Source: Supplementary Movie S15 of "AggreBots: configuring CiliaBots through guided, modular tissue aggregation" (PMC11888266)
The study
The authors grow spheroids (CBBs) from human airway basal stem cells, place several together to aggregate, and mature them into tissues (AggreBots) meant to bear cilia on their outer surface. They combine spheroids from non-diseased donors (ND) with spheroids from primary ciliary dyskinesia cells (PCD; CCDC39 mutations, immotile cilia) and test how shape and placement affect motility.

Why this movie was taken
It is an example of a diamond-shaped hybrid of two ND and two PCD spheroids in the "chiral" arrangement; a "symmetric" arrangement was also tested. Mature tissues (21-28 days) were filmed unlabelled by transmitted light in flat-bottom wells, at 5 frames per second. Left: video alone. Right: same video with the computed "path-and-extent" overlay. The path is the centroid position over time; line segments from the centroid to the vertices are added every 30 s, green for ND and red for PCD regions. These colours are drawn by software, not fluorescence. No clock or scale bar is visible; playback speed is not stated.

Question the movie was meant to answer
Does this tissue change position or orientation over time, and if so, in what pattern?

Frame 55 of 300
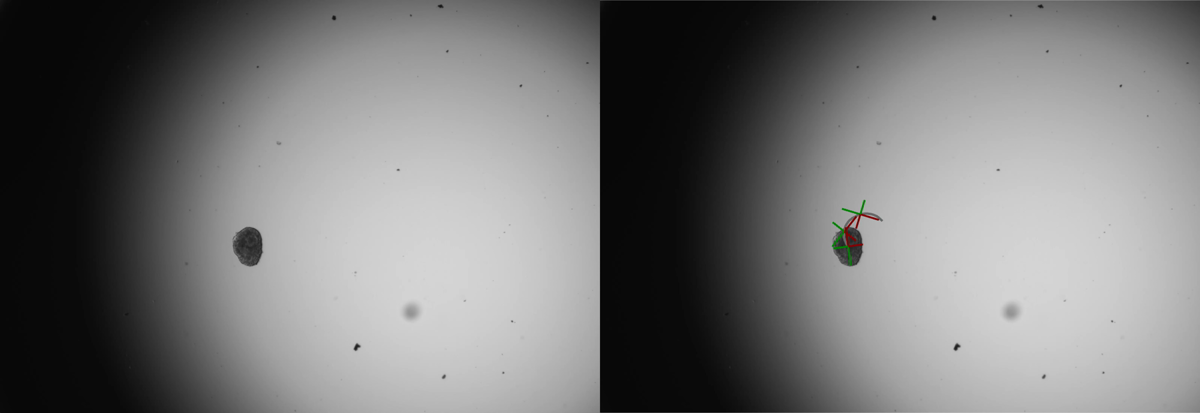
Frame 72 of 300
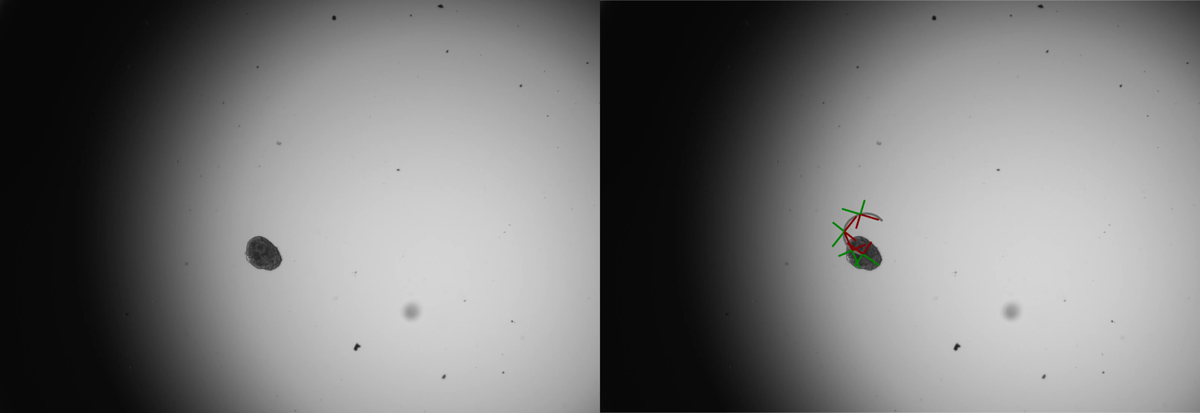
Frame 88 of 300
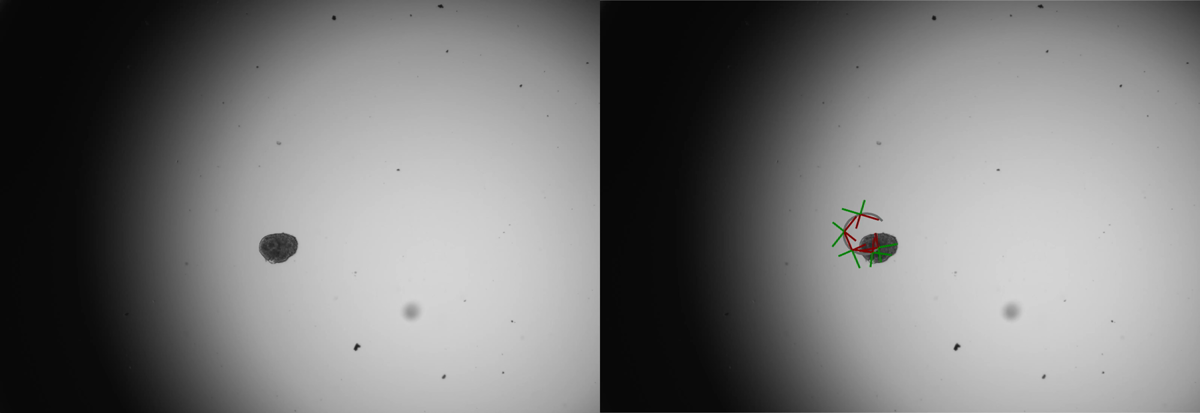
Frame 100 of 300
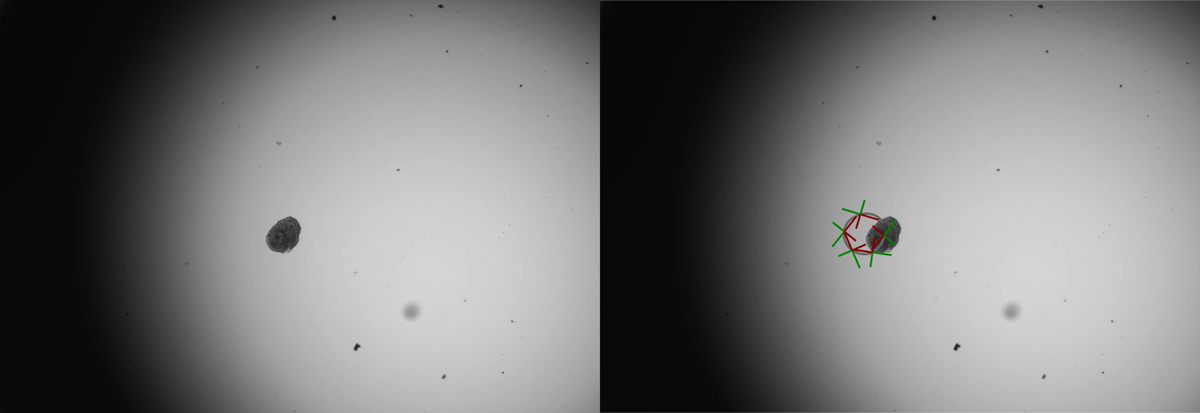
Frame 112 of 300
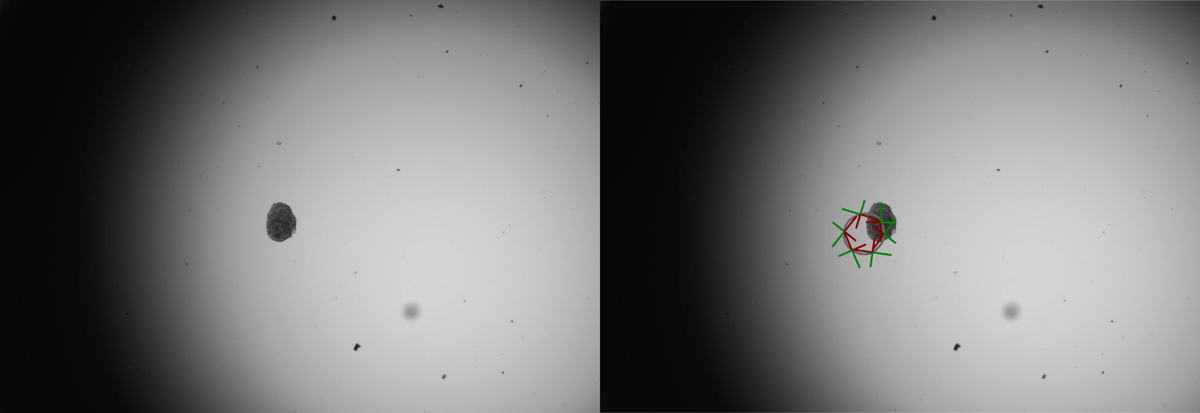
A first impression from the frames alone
The slow phase recurs at the same heading and nearly the same place in two laps. The notes treat the lap-one dip (frames 55-88) and the lap-two slow, halting phase (about 179-216) as separate events. On the contact sheets they fall at the same body headings (frames 60-86 match about 188-220) and in overlapping parts of the well. By eye, the chord over this sector is about 0.6 body lengths in both laps, but it takes about 26 frames in lap one and 32 in lap two. On either side the tissue swims at its usual speed. A slowing tied to heading or place argues against ciliary fatigue and against random stalls. It points to something fixed in the well or deposited there: a sticky or uneven floor patch, a slope, or mucus the tissue left on its first pass. The mucus idea is speculative, but would fit the second pass being slower and adding halts. The movie stops (frame 300) just before the tissue would enter this sector a third time, so the prediction is untested.

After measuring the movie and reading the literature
Living swimmer slows twice, probably for different reasons
A circling tissue robot made of human airway cells slows slightly in one part of its first loop and strongly, with brief near-stops, at the same heading in its second; drift explains part of the first dip, while the cause of the second is untested, though it overlaps the tissue's only pass over one small fixed speck.

This airway-tissue robot swims in slowly wandering circles, about 2.4 turns in 300 frames of roughly 1.5 s. The first reader saw it slow at the same heading in two laps and suspected something in, or deposited on, the floor. The decisive tests, rotating the well or filming more laps, cannot be run here, so causes below are inferred.

The coincidence is seen in 2 of 2 laps: minimum speed at headings 331 and 328 degrees, with chords and frame counts as stated. Lap-to-lap correlation is 0.59, matched by 2.8% of circular shifts; the filmed part of lap three, outside this sector, does not match lap two (r=-0.51). The events differ in kind. Lap one dips about 10% without stopping, and block-shuffling reaches that in 20% of draws, 0.3% without the lap-two stretch. Lap two falls about 35% with three near-complete halts.

Drift can tie slowing to heading. Fitted without the slow sectors, it predicts about half of lap one's dip, and 2 of 2 suspended particles also drift left. In S13 the slow heading recurs for five laps while the place moves about 55 px, and drift explains 90% of speed variance. That shows heading-locked slowing can arise without a floor patch. It is not general: drift explains little in S10, S12 and S14 and does not predict slower turning.

Drift does not explain lap two (predicted 1.10, observed 0.79). There, a static speck lies under the tissue only in frames 173-197; steps average 0.795 within 2 px of it and 1.154 otherwise, and lap one stayed at least 7.2 px away. About 3.7% of time shifts do as well. Against a snag: it was noticed after the fact, it is one contact, the first six steps after contact are normal, two of three specks were crossed freely, the last halt has no speck, and speed falls in lap three before contact. A spontaneous fall in ciliary drive is nearly as likely.

The mucus idea gains nothing: the floor looks unchanged and some of the fastest swimming was over revisited floor. Progressive fatigue is unlikely, given the recovery.

The paper reports averages; no passage or figure examined describes this slowing. Its Fig. 5A vi appears to swap the movie's green and red. The nearest opened paper, PMC10811512, reports circling and collisions but no within-lap speed map in the passages read. Overall: real slowing, partly drift, perhaps a snag, of modest interest.

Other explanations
A. Spontaneous fall in ciliary drive in lap 2, heading coincidental: about 30%. For: speed and turning rate fall together (r=0.68), speed also falls in lap 3 before any contact, only two passes. Against: recovery at 199-201 coincides with leaving the speck. No direct test: cilia are not resolved.
B. One sticky, uneven or sloping patch acting in both laps (first reader): about 17%. For: same heading, overlapping footprint (59-72% maximum pose overlap). Against: dips differ threefold; lap-1 frames 65-78 and frames 223-226 overlap the last halt pose by over 60% at 0.99-1.08 px/frame. A slope acts like drift and cannot be separated here.
C. Mucus laid on the first pass: about 5%. Against: no visible floor change (sector mean 0.00 and -0.02, sd 0.06-0.07); clear mucus could be invisible. Frames 252-276 ran at 1.2-1.4 px/frame on 0-4% fresh floor, and slowing began on about 24% fresh floor.
D. Held frames: about 5%; at most six steps, without which lap 2 is still slow (0.87).
E. Progressive fatigue: about 2%; later speed averages 1.31.

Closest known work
Nearest opened: PMC10811512 (Anthrobots, passages): airway-cell biobots tracked in 30 s blocks, circular movers 92% persistent, behaviour switches attributed in part to collisions, a subset called non-stalling. Same: circling human airway tissues with variable motion. Left as new: speed resolved by heading and place within laps, and one slow stretch overlapping one speck contact. PMC11888266 and PMC12467051 (opened, passages): same tissues and loop-de-loops, averages only. PMC12376695 (opened, passages): displacing versus static bots, no such analysis seen. PMC9135748 (listing only): flow shapes a swimmer's path, different system. A circling swimmer plus constant drift giving heading-dependent speed is established kinematics. Searches for tissue slowed by its own mucus trail found no match.

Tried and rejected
Stage shift (none). Frame repeats (not exact; 5-frame background pulses taken to be video compression). Change of background flow at frame 165: the kymograph kink fell on my path nodes, a sampling artefact; direct tracking is smooth. Collision with particle A: about 75 px away at the first halt, reaches the tissue about frames 230-245 without slowing. Floor residue (none seen). Fresh versus visited floor: correlation -0.35 after frame 110, slower on fresh floor, opposite to the mucus idea. Drift model on S11: unusable, body nearly round. Heading and place cannot be separated within S15: laps overlap too much.

